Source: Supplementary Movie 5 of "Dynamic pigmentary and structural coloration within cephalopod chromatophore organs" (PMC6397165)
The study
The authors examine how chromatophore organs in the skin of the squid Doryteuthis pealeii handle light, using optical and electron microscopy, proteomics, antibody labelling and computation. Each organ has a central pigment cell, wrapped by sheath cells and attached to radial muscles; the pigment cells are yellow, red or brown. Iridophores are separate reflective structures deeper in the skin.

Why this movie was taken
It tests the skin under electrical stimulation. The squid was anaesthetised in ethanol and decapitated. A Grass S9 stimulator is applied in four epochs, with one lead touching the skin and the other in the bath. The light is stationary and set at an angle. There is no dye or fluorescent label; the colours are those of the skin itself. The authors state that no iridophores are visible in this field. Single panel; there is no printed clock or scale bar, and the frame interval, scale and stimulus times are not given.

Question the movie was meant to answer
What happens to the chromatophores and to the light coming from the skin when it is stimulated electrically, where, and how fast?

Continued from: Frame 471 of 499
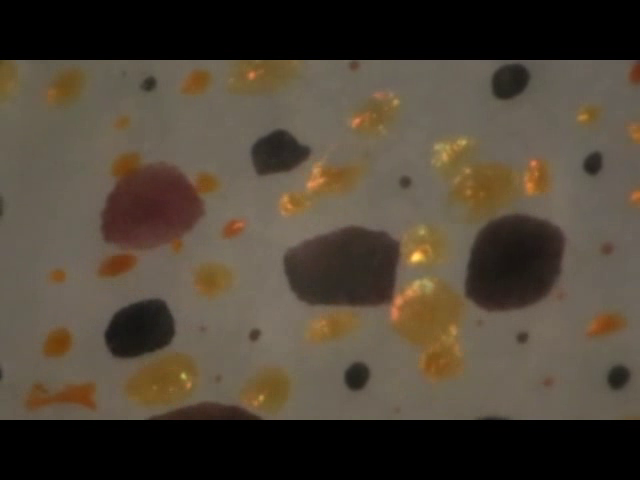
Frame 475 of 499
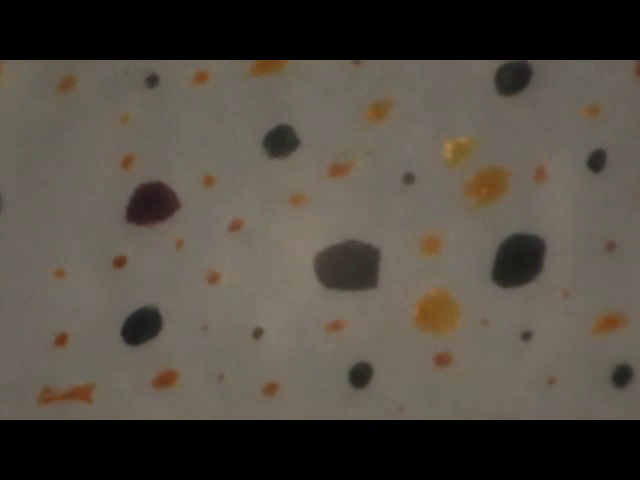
Elastic recoil now closes the whole patch, and even the organs that opened late are shrinking as their radial muscles let go. The upper red-type cell and the far-side brown cell lose nearly half their width in four frames, and the central brown cell about 40%. The upper cell turns from translucent maroon to near-black purple, as packing thickens its pigment layer. The central cell keeps straight sides and corners, probably from lingering tension at its attachments.

Reflection again collapses before size. The late golden disc beside the central cell loses most of its pink rim flecks between frames 472 and 473 while narrowing by only about a tenth. The small organ above it shifts from yellow to orange-pink flecks in one frame with little shrinkage. In a far-side organ, flecks go from yellow to orange-pink, then fade to yellow as it keeps closing. Pigment filtering alone should not reverse like this, so changing angle or layer spacing in a reflector, plausibly the sheath cells, probably contributes.

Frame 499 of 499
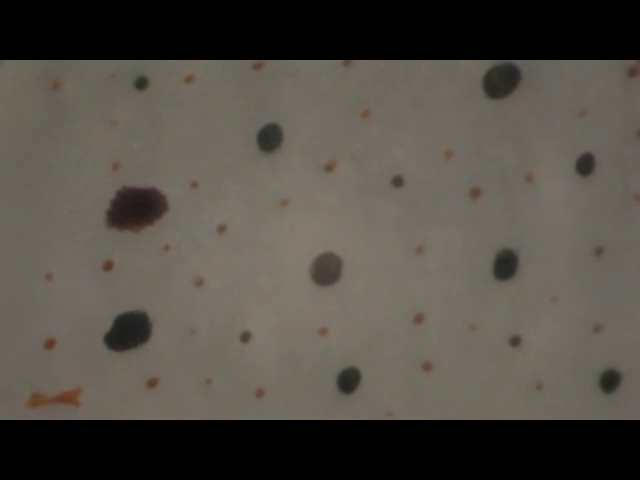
The fourth response ends by elastic recoil, but two neighbouring organs then reopen while the rest of the skin stays shut. By frame 479 the late golden disc beside the central brown cell has collapsed to a small reddish dot, consistent with its pigment packing together, and the sparkle is gone. The central cell loses its corners and rounds up by about frame 487, as if the last tension at its attachments has faded.

The red-type cell shrinks until about frames 483–485, then widens by roughly 80% by frame 499, thinning to purple-maroon with a serrated rim. The brown cell near the bow-tie organ widens by about a third and regains its notch. These are the two cells that crept before the fourth stimulus. Their opening takes many frames, unlike the near-synchronous stimulated openings, so spontaneous muscle activity or a local after-discharge is more likely than another stimulus; denervated squid chromatophores elsewhere show such slow transient expansions [PMC3069962]. Because the red-type cell had recoiled first, its reopening needs renewed contraction. Neither cell visibly sparkles, so pigment expansion alone again fails to produce reflection.

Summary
Each chromatophore organ is a small neuromuscular machine: radial muscles stretch an elastic pigment sac into a thin disc, and recoil closes it. With the brain gone, the skin rests mostly retracted (frames 1–10, 48–203), apart from a brief, probably spontaneous opening of one disc at the field's corner (181–187). Four responses follow, presumably to the four stimulus epochs. In the first (about frames 11–29), second (204–229) and fourth (462–479), brown, red-type and small golden organs open, with many near the bow-tie organ peaking and closing before others. In the third (302–320), small golden organs open while the large brown cells stay shut.

As sacs widen, dark reddish dots become orange to golden and a black-looking cell becomes maroon, consistent with a thinning pigment layer. Bright flecks appear within many small expanded organs and vanish on closure. The large brown and red-type cells show no obvious sparkle here. The bow-tie organ stays stretched throughout. Two neighbouring large cells creep open before the fourth stimulus and slowly reopen by frame 499, independently of the rest.

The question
The movie answers this partly. Stimulation clearly opens many chromatophores, and bright reflection arises within or at the edges of small golden, orange or reddish organs. Closed neighbours and the skin between them do not sparkle under the same fixed light (frames 13, 215, 464; compare 111 and 499). With no iridophores visible, this points to the chromatophore organs themselves. Golden pigment area peaks 5–7 frames after opening starts, reflection appears within about one to three frames of opening, and organs mostly close within about 20 frames. Seconds and latency cannot be given, because frame interval and stimulus times are unknown. Sheath cells, which contain high-index protein [PMC9149877], are a good candidate reflector, but this view cannot resolve them or fully exclude glare from tilted surfaces.

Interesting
1. Reflection is uncoupled from sac size. In all four responses it falls to half its peak one or two frames before golden pigment area does. Flecks fade while organs are still broad (215–217, 309–311, 472–473), and some change colour and back. Reflector angle or layer spacing may matter as well as pigment filtering. In another movie of the study, where the light is swept across the skin, red and brown organs also reflect, so their dullness here may reflect light angle more than lack of a reflector. I am fairly confident of the uncoupling, less so of the cause. Spectra taken while the illumination angle varies, or while a single sac is stretched, would test it.

2. The third response was selective for small golden organs; the large brown cells did not open in any frame. Colour-matched motor units, reported in other cephalopods [PMC13345625], could explain this, as could lower current or a moved electrode. I am confident of the selectivity, not of its cause. Graded stimulation of single nerve branches, with the electrode fixed, would separate these.

3. The red-type cell recoiled incompletely after the second response, then crept larger from about frame 282, before the third stimulus. After the fourth response it recoiled, then reopened with its brown neighbour (from about 485). Spontaneous muscle activity is likely, and denervated squid chromatophores elsewhere show slow transient expansions [PMC3069962], but residual current or after-discharge remains possible. Muscle calcium imaging with and without tetrodotoxin, which blocks nerve firing, could test whether axons drive it.

